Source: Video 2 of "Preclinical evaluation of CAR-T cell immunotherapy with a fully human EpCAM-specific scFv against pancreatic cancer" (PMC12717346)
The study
The authors build two CARs with a fully human anti-EpCAM scFv, one with a CD28 domain (28 CAR) and one with a 4-1BB domain (BB CAR), and test human T cells carrying them against pancreatic cancer cells in culture, spheroids, organoids and mice.

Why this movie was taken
It belongs to the three-dimensional spheroid assay. EpCAM-positive BxPC-3 pancreatic cancer cells expressing GFP (green; total GFP is used as a measure of the amount of target cells) form a spheroid in an ultra-low-attachment well, and effector T cells are added. By file order these are BB CAR-T cells at four per target cell, with a BxPC-3-only spheroid. This is unsure: it could be another video of the set, such as 28 CAR-T cells with a mixed spheroid also containing EpCAM-negative hTERT-HPNE cells, shown without their red channel. Single panel, bright field (grey) plus GFP, Incucyte imaging every 4 h; printed clock 0 to 3 days. Scale bar 600 µm.

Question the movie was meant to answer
What happens to the spheroid and its GFP signal over three days with the added T cells, and when?

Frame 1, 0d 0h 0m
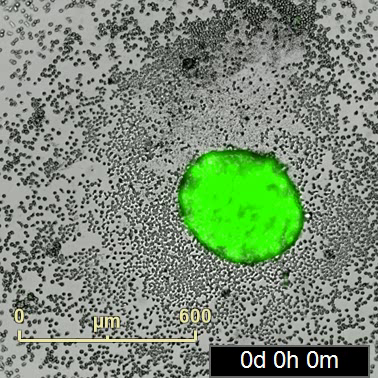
BxPC-3 pancreatic cancer cells, denied a surface to grip in the ultra-low-attachment well, have adhered into a compact spheroid about 400 µm across, together with a second cell type that this recording cannot show. The merged-channel recording of the same well shows RFP-positive cells, by the study's design the EpCAM-negative hTERT-HPNE pancreatic cells, concentrated in the core and dotted through the outer layer. The added T cells therefore meet targets and non-targets side by side. They probably carry the CD28-domain CAR, judging from how the recordings pair up. CAR-T cells generally kill bound, antigen-positive cells mainly with perforin and granzymes (PMC6470706). A spheroid makes this harder than a monolayer: T cells must engage its outer layer and work inward through tightly joined cells.

At time zero the spheroid looks intact. GFP, which needs living cancer cells with sealed membranes to be retained, fills nearly the whole mass up to a smooth margin; the signal is saturated in the centre, so modest early losses could go unseen. The T cells lie mostly single or in loose drifts, dense beside the spheroid and some touching it, without the large clusters that activated T cells often form. Contact is possible already, but no killing is evident.

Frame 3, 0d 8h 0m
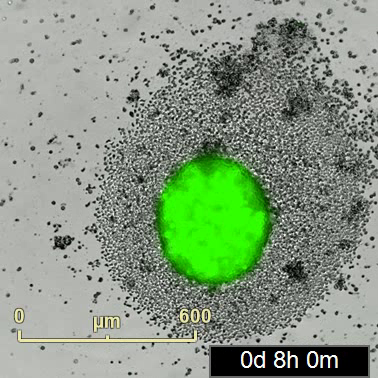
The T cells have assembled around the spheroid, bringing many more effectors within reach of EpCAM, but they have not yet visibly reduced the tumour. Most of the gathering was over by 4 h: the outlying cells largely disappeared from the surroundings and a dense carpet nearly 1 mm wide formed around the spheroid, changing little by 8 h. The same carpet forms as fast in the companion well with, by file order, control T cells, so gathering needs no CAR; cells rolling to the low point of a probably round-bottomed well would explain it.

Several compact clumps now stand out in the carpet, possibly early activation clusters, though settling can also pack cells together. One dark group abuts the spheroid beside a dimmer notch in its GFP. The merged recording shows a patch of RFP-positive, EpCAM-negative cells at that notch, so it is more likely a spot poor in cancer cells than a first site of attack. The unattached spheroid has shifted and changed outline, but its total GFP is not reduced (about 7% above the start, against 5% in the control), so most cancer cells probably remain intact.

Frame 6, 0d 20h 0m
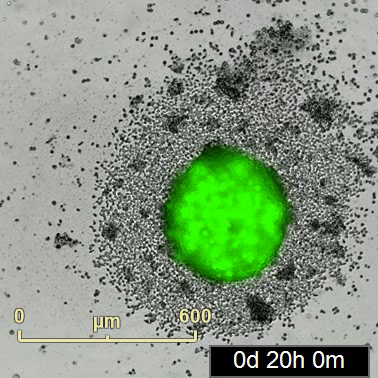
The T cells are probably becoming activated, and the tumour shows its first signs of damage. Clumps multiply and enlarge across the carpet from 12 h onward, well after gathering ended; the control carpet stays much smoother, with about a third of the clump area at 20 h, so settling alone no longer explains them. LFA-1–ICAM-1 clustering is a hallmark of T-cell activation (PMC6143661), though activation is not measured here.

GFP becomes dimmer and patchier, most clearly between 16 and 20 h, first in the outer 60 µm while the centre holds. Total GFP levels off at about 1.06 times its starting value, whereas the control's climbs to 1.19, so killing or stalled growth already shows against a growing control. Probably outer cancer cells are losing membrane integrity and leaking GFP; overlying T cells may dim the rim too.

The spheroid widens by about 25 µm on average from 8 h, but the control widens as much, so growth suffices to explain it. The notch has become a larger dim cap, and the merged recording shows it packed with RFP-positive cells, as are parts of the rim. The EpCAM-negative cells are coming to occupy margin where cancer-cell signal is weak. Any killing is still partial, and T-cell entry is not resolved.

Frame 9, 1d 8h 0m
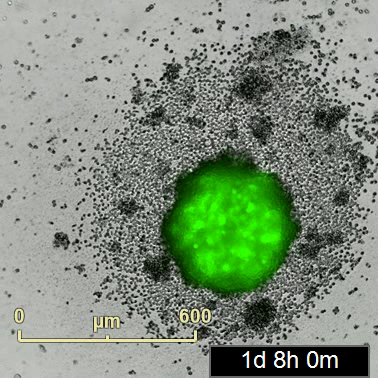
The tumour is now losing GFP-retaining cells across much of its mass, and the loss is speeding up: it is modest until 1d 4h, then clear by 1d 8h, when total GFP is about 11% below its start while the control's is about 30% above. The nearly continuous bright core has broken into islands and small bright points on a dimmer background. The points could be surviving cells or rounded, dying cells that still hold GFP.

The dim rim has thickened into broad shells at opposite sides, and the mass widens by about another 25 µm, becoming angular. In the merged recording of this well the shells and the cap are largely filled by RFP-positive, EpCAM-negative cells, with RFP-free dark gaps that probably hold T cells or dead cells. The bulk is thus kept partly by cells the CAR cannot recognise, while GFP is lost most deeply near the surface, fitting killing that works inward. A small central dim spot at 20 h became clearer by 1d 4h, then blended into the patchiness; RFP is strong there, so EpCAM-negative cells are a likelier cause than a lumen.

The T-cell clumps shift, and several become larger or rounder, consistent with sustained activation; division is not resolved.

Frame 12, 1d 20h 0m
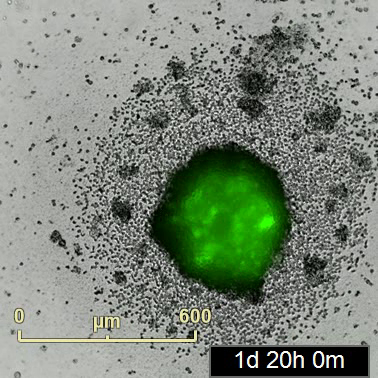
The T cells are now adding whole clusters to the spheroid while its cancer cells keep losing GFP, down to about 0.6 of the starting total. The clump beside one flank merges with the mass by 1d 12h. A larger one closes the gap, docks by 1d 16h next to a fresh notch in the GFP, and by 1d 20h is a dark spur; it carries only faint RFP, so it is probably mostly T cells. Docking may deliver many effectors at once, through migration, adhesion or simply rolling inward. Another clump instead moves away from the tumour and joins a neighbour, which the merged recording shows to hold a group of RFP-positive cells.

Most bright points fade, leaving a few islands in a weaker haze. One conspicuous point at 1d 16h is gone 4 h later, which fits membrane rupture better than slow GFP turnover, though it may have moved out of focus. The dark shell thickens while the total outline barely changes. It is dark only because RFP is not displayed: much of it is RFP-positive, so EpCAM-negative cells, with T cells and probably dead cells among them, are replacing lost tumour bulk. The central dim spot is distinct again from 1d 12h, still with strong RFP.

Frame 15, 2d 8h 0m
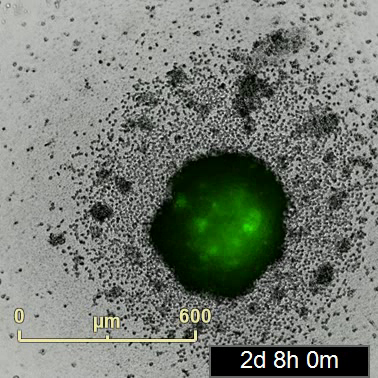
The tumour keeps losing GFP-retaining cells without a pause, and by 2d 8h what remains is a dim central haze holding a few small islands, about 0.3 of the starting GFP while the control's has risen to about 1.4. The dark shell now surrounds it on all sides. The merged recording shows that this shell is largely RFP-positive, as bright lobes along the margin and a continuous sheet on the flank where it is broadest. EpCAM-negative cells therefore persist and spread where GFP-positive cancer cells vanish, which fits killing that works inward and spares them. Cells in the shell may also absorb or scatter light, so GFP probably overstates the loss somewhat.

The brightest island, near the opposite flank, dims and rounds up but lasts all 12 h. It may hold cells that T cells have not yet reached, or dying cells still sealed. The central dim spot fades into its surroundings by 2d 4h, as neighbouring cells lose signal.

The docked spur flattens into the margin, where RFP-positive lobes also sit, so T cells and EpCAM-negative cells share this edge. The mass does not shrink, still about 460 by 515 µm, though a new notch opens beside a small GFP patch. Away from the tumour, two large clumps fuse by 2d 0h, one carrying RFP-positive cells, and the merged group then extends a tail toward it.

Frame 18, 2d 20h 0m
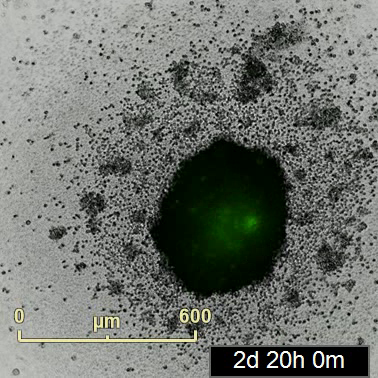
The tumour is down to its last GFP-retaining cells, with roughly a tenth of the starting signal. Islands on the notched side fade by 2d 12h, including the patch beside the notch. The haze then contracts toward the opposite flank, and by 2d 20h only a trace surrounds one small, dim spot, the remnant of the long-lasting island. The steady loss fits continued killing of the remaining pockets, with the last cells probably the least accessible. Faint survivors could still be hidden behind the dark shell.

The mass does not collapse: the notch fills by 2d 12h and the outline lengthens to roughly 465 by 535 µm, with a low peak toward the large clumps. The merged recording shows why: nearly the whole mass, including the peak, is now RFP-positive. EpCAM-negative cells have become its main visible population, so its size no longer tracks tumour burden. Their growth or spreading, with T-cell accumulation, could explain the lengthening. Activated CAR-T cells can kill antigen-negative neighbours in other systems (PMC11225608), but no net loss of RFP-positive cells shows here.

The merged T-cell group, which still holds a compact RFP-positive group, pulls its tail back instead of reaching the tumour. A neighbouring group opens into a loose ring, and two small clumps fuse, so the T cells are still rearranging.

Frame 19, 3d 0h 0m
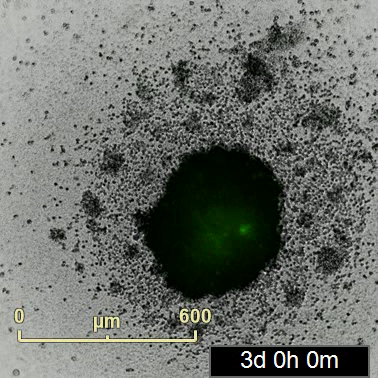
The T cells have nearly cleared the GFP-retaining tumour cells by the end of the movie, though a remnant holds on. The haze dims further, and the last island tightens into a smaller point that travels about 35 µm with the shifting mass, so it is probably the same few cells, either sheltered survivors or dying cells still sealed.

The mass stays about 465 µm wide while its peak flattens, shortening it slightly to roughly 520 µm, and in the merged recording it remains RFP-positive almost throughout. As it shifts, its flank meets a small T-cell clump that barely moved, so this docking needs no directed T-cell migration. The loose ring of T cells breaks up further and an elongated clump rounds up.

Over three days, gathering came first, clustering and faint dimming by 20 h, clear GFP loss from about 1d 8h, then decline to under a tenth of the start without collapse. In the matched control well, identified by file order, GFP instead rises by half and the spheroid grows. So the loss depends on the effector cells being CAR-T cells rather than on culture, imaging or mere T-cell crowding, while the EpCAM-negative neighbours persist. That fits EpCAM-directed killing, one well per condition.

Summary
BxPC-3 cells hold together in a compact, GFP-retaining spheroid about 400 µm across. The merged-channel recording of this same well shows that it is a mixed spheroid, also containing RFP-positive cells, by design EpCAM-negative hTERT-HPNE cells, that are not displayed here. By 4 h the T cells had gathered into a carpet around it, as control T cells also do, probably by rolling down a curved well floor. GFP was not reduced at 8 h. From 12 h T-cell clumps multiplied well beyond the control, suggesting activation, and by 20 h GFP was dimmer and patchier with a dim rim. Clear loss came between 1d 4h and 1d 8h, when the bright core broke into islands. T-cell clumps docked at 1d 12h and 1d 16h, and a shell without GFP thickened until it surrounded a dim haze at 2d 8h. By 2d 20h only a trace and one small spot remained, still present at 3d. The mass never collapsed, ending about 465 by 520 µm, because RFP-positive cells came to fill nearly all of it, with T cells and probably dead cells among them. This sequence fits killing of EpCAM-positive cells from outside inward that leaves EpCAM-negative cells behind.

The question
The spheroid keeps its bulk and widens, while displayed GFP falls from nearly filling the mass to about 0.9 of its starting total at 1d 8h, 0.6 at 1d 20h, 0.3 at 2d 8h and under 0.1 at 3d. Dimming is first evident at 20 h. In the matched control well GFP rises to about 1.5 and the spheroid grows to about 470 µm, so the loss is not explained by culture, imaging or T-cell crowding. Saturation could hide early losses, and the shell probably exaggerates later ones. The pairing of recordings makes this the mixed model, and file order makes it probably the 28 CAR at four T cells per target, with the control identified the same way. It is one well per condition.

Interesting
First, the tumour loses GFP without losing size, and the paired RFP channel largely explains why. Displayed RFP in the mass rises about threefold, against 1.6-fold in the control. EpCAM-negative cells may divide into freed space, spread to the surface, or simply be less shielded. I am confident that they persist, less of why RFP rises more; EdU labelling with Ki-67 and cell counts after dissociation would separate these.

Second, clear GFP loss lags T-cell gathering by about a day. T cells may need activation and expansion, or enough hits to breach tightly joined cells. The lag is well supported, though saturation may lengthen it; a caspase or calcium reporter imaged every few minutes, with pre-activated T cells or varied doses, would separate these.

Third, CAR-T cells elsewhere can kill antigen-negative neighbours once activated (PMC11225608), yet here RFP-positive cells show no net loss, even a small free group inside a T-cell clump. Bystander killing may be weak, or outpaced by growth. Confidence is moderate; a death dye scored within RFP-positive cells, and Fas blockade, would tell.

